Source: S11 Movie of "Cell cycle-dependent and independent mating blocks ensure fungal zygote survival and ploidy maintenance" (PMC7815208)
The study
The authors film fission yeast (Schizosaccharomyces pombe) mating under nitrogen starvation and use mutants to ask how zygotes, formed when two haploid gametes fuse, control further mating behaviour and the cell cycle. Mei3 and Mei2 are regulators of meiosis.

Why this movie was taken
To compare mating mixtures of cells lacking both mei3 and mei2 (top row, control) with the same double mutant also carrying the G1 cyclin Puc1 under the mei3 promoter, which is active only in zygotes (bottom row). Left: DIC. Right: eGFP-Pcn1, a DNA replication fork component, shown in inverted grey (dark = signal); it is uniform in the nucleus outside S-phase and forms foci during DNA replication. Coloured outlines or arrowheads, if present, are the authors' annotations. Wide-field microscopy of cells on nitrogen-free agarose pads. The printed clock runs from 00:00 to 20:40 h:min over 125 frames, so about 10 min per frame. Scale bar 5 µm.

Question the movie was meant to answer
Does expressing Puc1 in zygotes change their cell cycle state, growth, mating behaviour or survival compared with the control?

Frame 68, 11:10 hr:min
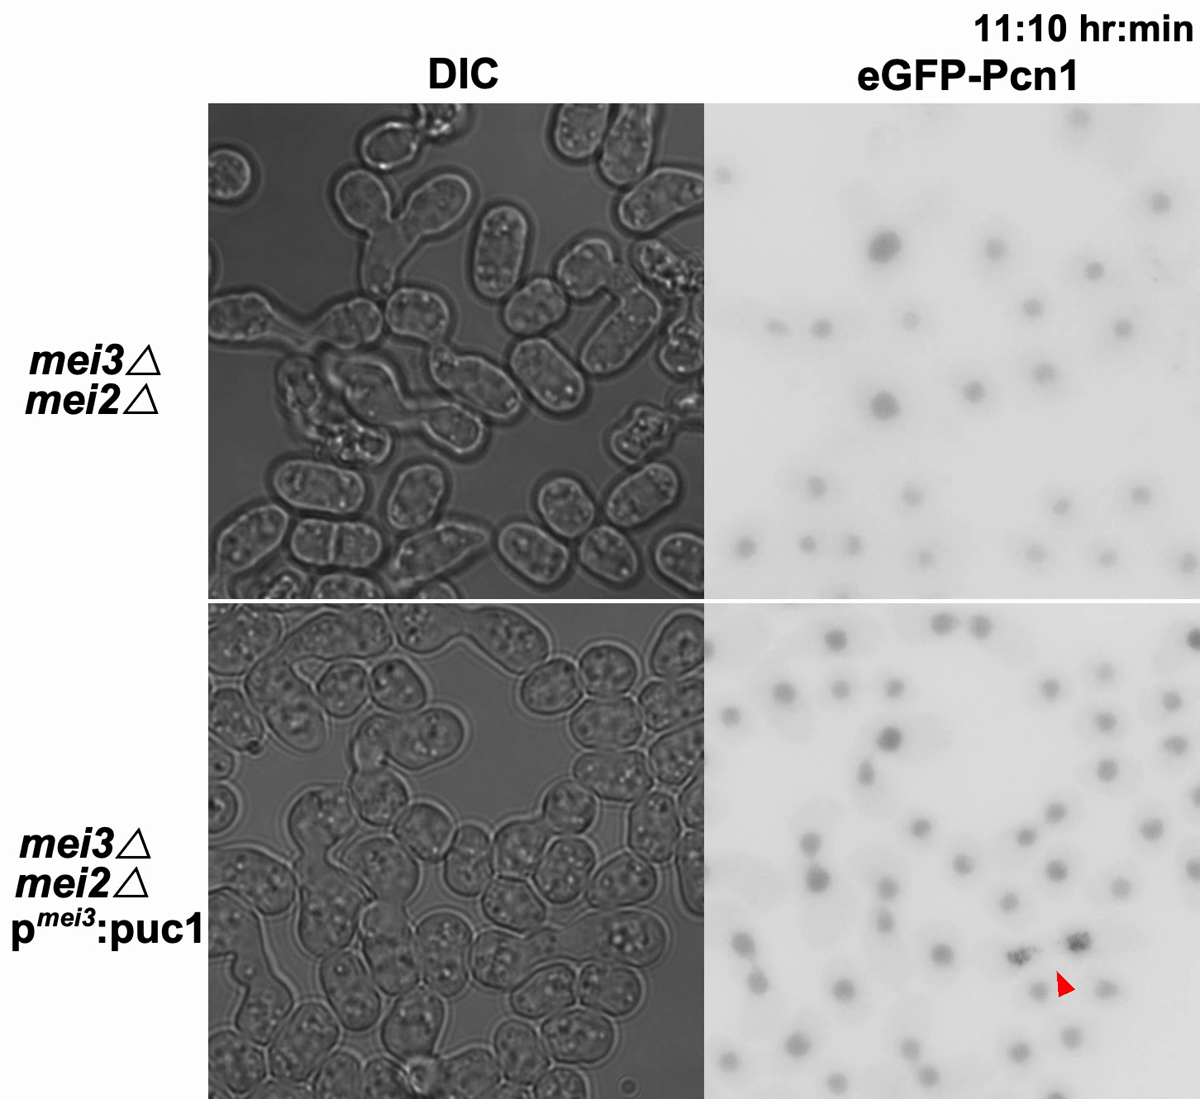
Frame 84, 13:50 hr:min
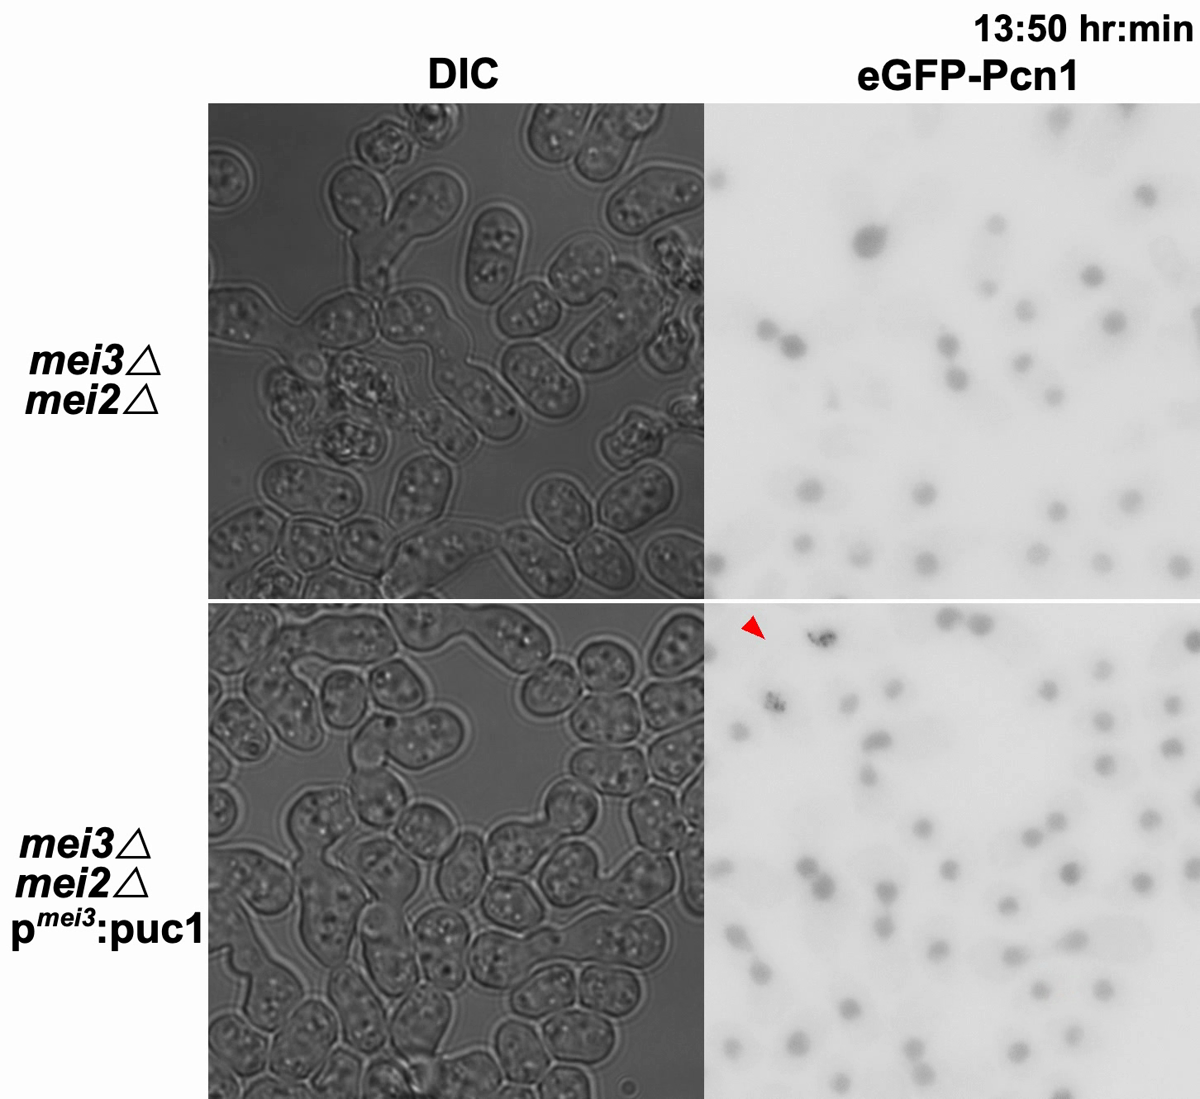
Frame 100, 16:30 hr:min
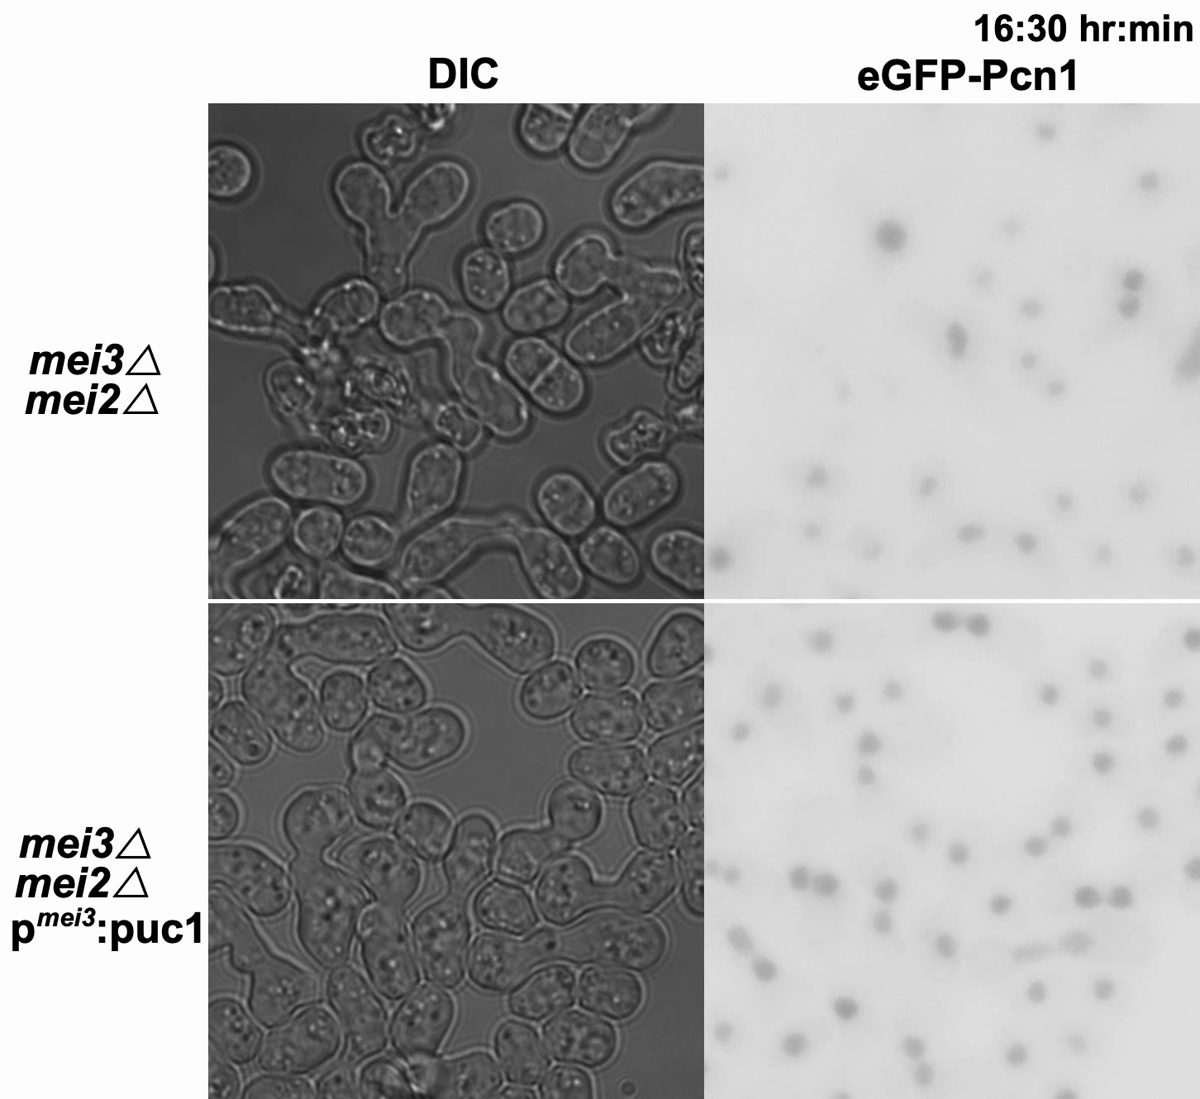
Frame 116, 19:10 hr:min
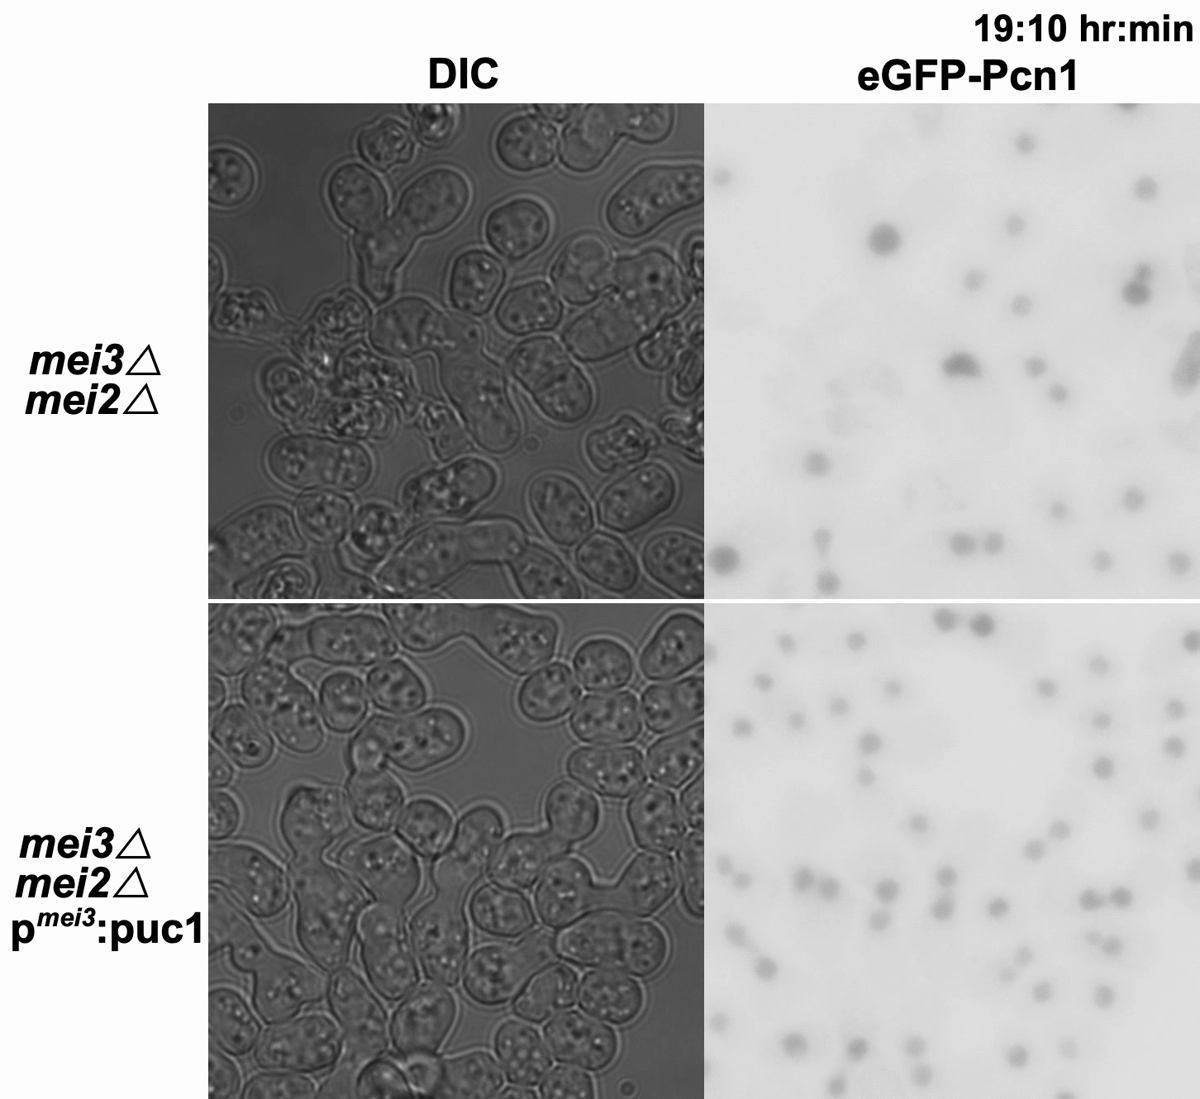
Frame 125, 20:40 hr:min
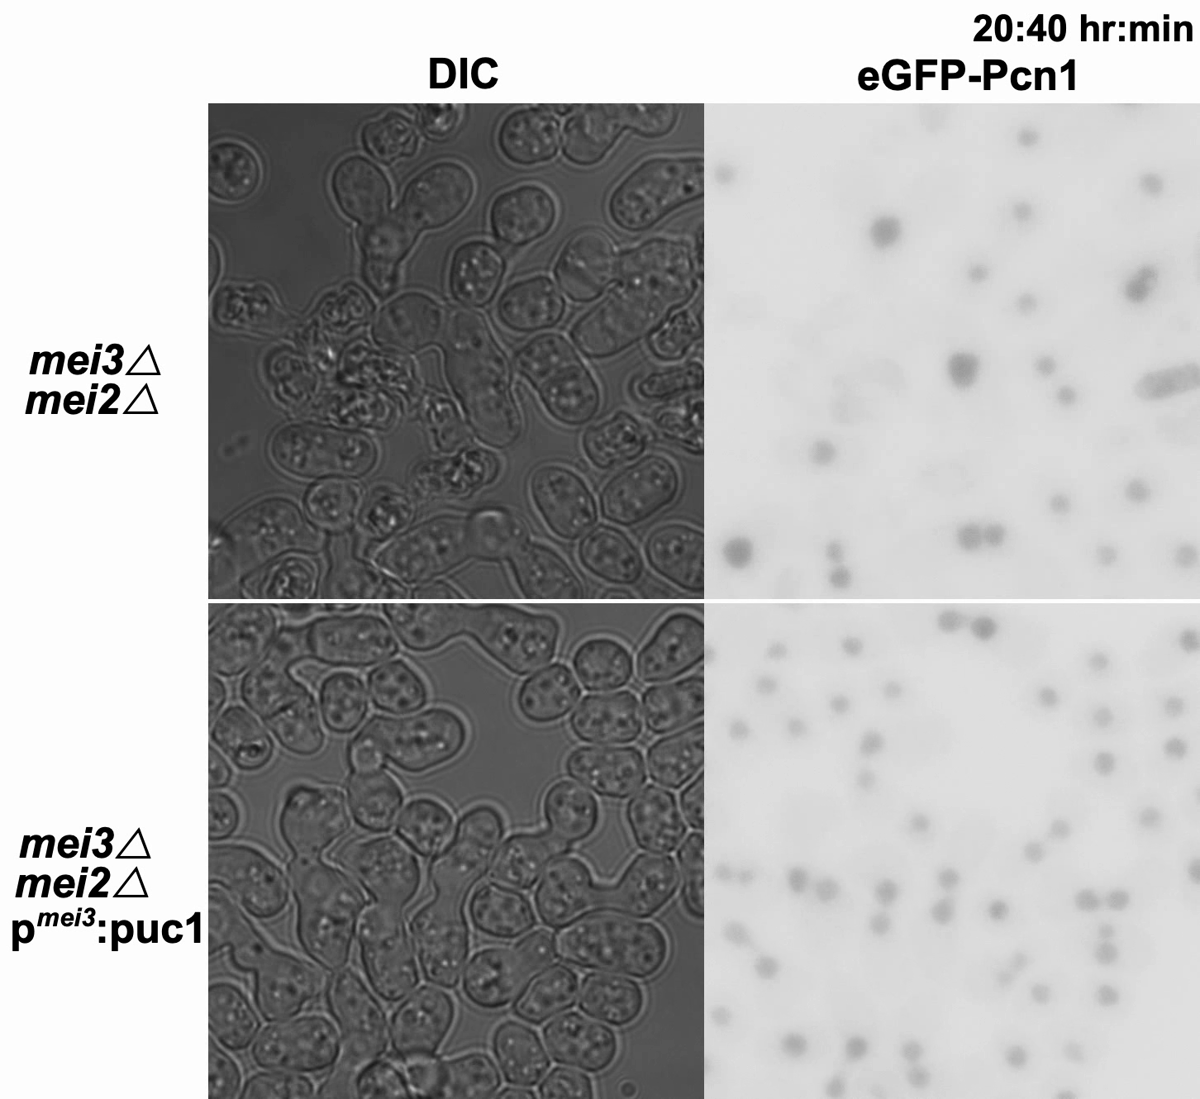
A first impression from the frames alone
Zygotes that replicate have well-separated nuclei; zygotes with close nuclei never replicate. Seen: at S-phase onset the nuclei of the two fully visible responders are about 5-6 µm apart. The clearest non-responders hold their nuclei about 2-3 µm apart for many hours without foci. The notes treat the variable response as a difference in Puc1 dose, but inter-nuclear distance appears to sort the two classes. Inference: Puc1-CDK that acts early may stop nuclear approach. Alternatively, close SPBs or nuclei on the karyogamy path may resist S-phase entry. A third option is that zygotes choose early between a karyogamy programme and a vegetative-cycle programme. Only two responders are fully visible, so this is a lead.

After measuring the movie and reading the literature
Puc1 zygotes: nuclei approach but stay unfused
In one filmed field, the two fully visible Puc1 zygotes that copied their DNA did have wider-spaced nuclei than ten that did not, but spacing does not explain the response; more strikingly, none of eight well-followed non-replicating Puc1 zygotes merged their nuclei, against six of seven controls.

When two fission yeast gametes fuse, their nuclei normally move together and merge. The reader proposed that Puc1-expressing zygotes replicate only if their nuclei are far apart. The decisive tests, Puc1 level per cell, many fusion-timed zygotes and a block of nuclear approach, cannot be run on this single field.

As a description the sorting partly holds. I tracked twelve Puc1 pairs and scored replication foci. At S onset the two fully visible responders had nuclei about 5 µm (A) and 6-6.5 µm (bent B) apart. Ten non-responders settled at about 1.8-3.6 µm without foci, two of them followed only briefly. Finding the two responders at the top of twelve has a chance of 1 in 66, chosen after seeing the data.

The causal reading is not supported. A's nuclei moved about 3 µm at fusion, like the others; they began farther apart, in a long zygote. Against a pure length effect, E and K are as long and have close nuclei. Only B failed to approach. A third responder at the edge began S-phase just after its nucleus moved toward its partner, and later shows two nuclei about 2-3 µm apart; its distance at onset is off the field. In other strains replication occurs in many nuclear states: before and during joining in wild type and mei2Δ, and in merged nuclei in SMS (text). These strains carry Mei2 or Mei3, so a special rule in the Puc1 background is not excluded.

A different contrast appeared. Six of seven control zygotes merged their nuclei, mostly 10-30 frames after approach. None of eight non-replicating Puc1 zygotes followed for at least 38 frames did, the longest for about 17 hours (p = 0.0014). Control merging is also seen in S9 and S5 Fig. Several points count against reading this as a Puc1 block: one field per strain, my unblinded choice of two-nucleus pairs, one control that did not merge, one Puc1 pair (D) overlapping that control's values, and a G1-arrested mei2Δ zygote in S10 that stayed unfused for many hours without the Puc1 construct. The association is seen; cause and mechanism are untested.

The paper reports S-phase, division, growth and mating for this strain, but I found no nuclear distance or karyogamy result in its text, Fig 6 or S5 Fig. The nearest other print is mal3Δ twin meiosis, in which the cycle proceeds without karyogamy. The unfused nuclei are the part worth checking; the reader's rule is not.

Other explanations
(1) Early or high Puc1-CDK stops nuclear approach in responders (about 25%). For: B shows no approach; A stalls at about 5 µm. Against: A did approach and M's nucleus was moving toward its partner before S-phase; Puc1 not measured.
(2) Close nuclei or SPBs resist S-phase (about 5%). Against: SMS zygotes replicate after karyogamy (text; images); WT and mei2Δ foci persist while nuclei join. These strains carry Mei2 or Mei3, so the puc1 background itself is untested.
(3) Early choice between a karyogamy and a vegetative programme (about 10%). Against: 0 of 8 close puc1 zygotes complete karyogamy.
(4) Chance in two cells is part of the leading view (ordering 1/66, post hoc).
(5) Puc1 dose alone decides replication: compatible with everything here, untestable.
For the merging difference: (a) field, strain or focus difference; (b) my unblinded choice of two-nucleus pairs, which could hide early-merged puc1 zygotes; (c) overlap in wide field looking like merging, although control nuclei become one larger round nucleus; (d) slower zygote growth or tighter packing in the puc1 row, which the paper shows as reduced growth (S5C); (e) G1-arrested zygotes can stall unfused without Puc1, as the one mei2Δ zygote in S10 did for a long time.

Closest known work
PMC7815208 (source, opened): same movie; reports S-phase before or after nuclear fusion in WT/SMS, so replication and karyogamy are already shown to be separable; no puc1 nuclear distance or fusion result.
PMC3673945 (nearest other paper, opened, passages): mal3Δ zygotes enter meiosis I before karyogamy is complete, giving twin haploid meiosis. Same: the cycle proceeds with unfused nuclei. Different: microtubule defect, meiotic cycle, no cyclin.
PMC5769579 (opened, passages): Puc1 inhibits mating dose-dependently; no karyogamy data in the passages read.
Openings only, not opened: PMC9845910 (Tht1 and karyogamy), PMC4291462 (Kar5), PMC4411289 and PMC8196990 (meiotic cyclins).
From memory, unchecked lead: budding yeast work linking CDC28/G1 state to nuclear fusion.
Left as new: nuclei of Puc1-expressing, non-replicating fission yeast zygotes that approach but do not merge. Seven searches found no such report; the search covers openly licensed titles and abstracts only.

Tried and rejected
L as a replicating zygote: rejected, contrast blip was a tracking loss. 'Mctl' trace in a check: daughters of a dividing gamete, not a zygote. Control Z1: automatic tracking failed after merging, scored by eye. S10 cycling zygote: automated distance after about frame 46 unreliable because the merged nucleus is elongated. Puc H 'merged' frames 1-11 in a check are before its mother cell divided, so not karyogamy. Distances wobble during S-phase because the peak jumps between foci. Zygote area not segmented because cells touch; lengths hand-read, J and L not measured. No fusion marker: the approach step stands in for fusion, and B has none. A field-wide, blinded count of merged nuclei in the puc1 row was not run.

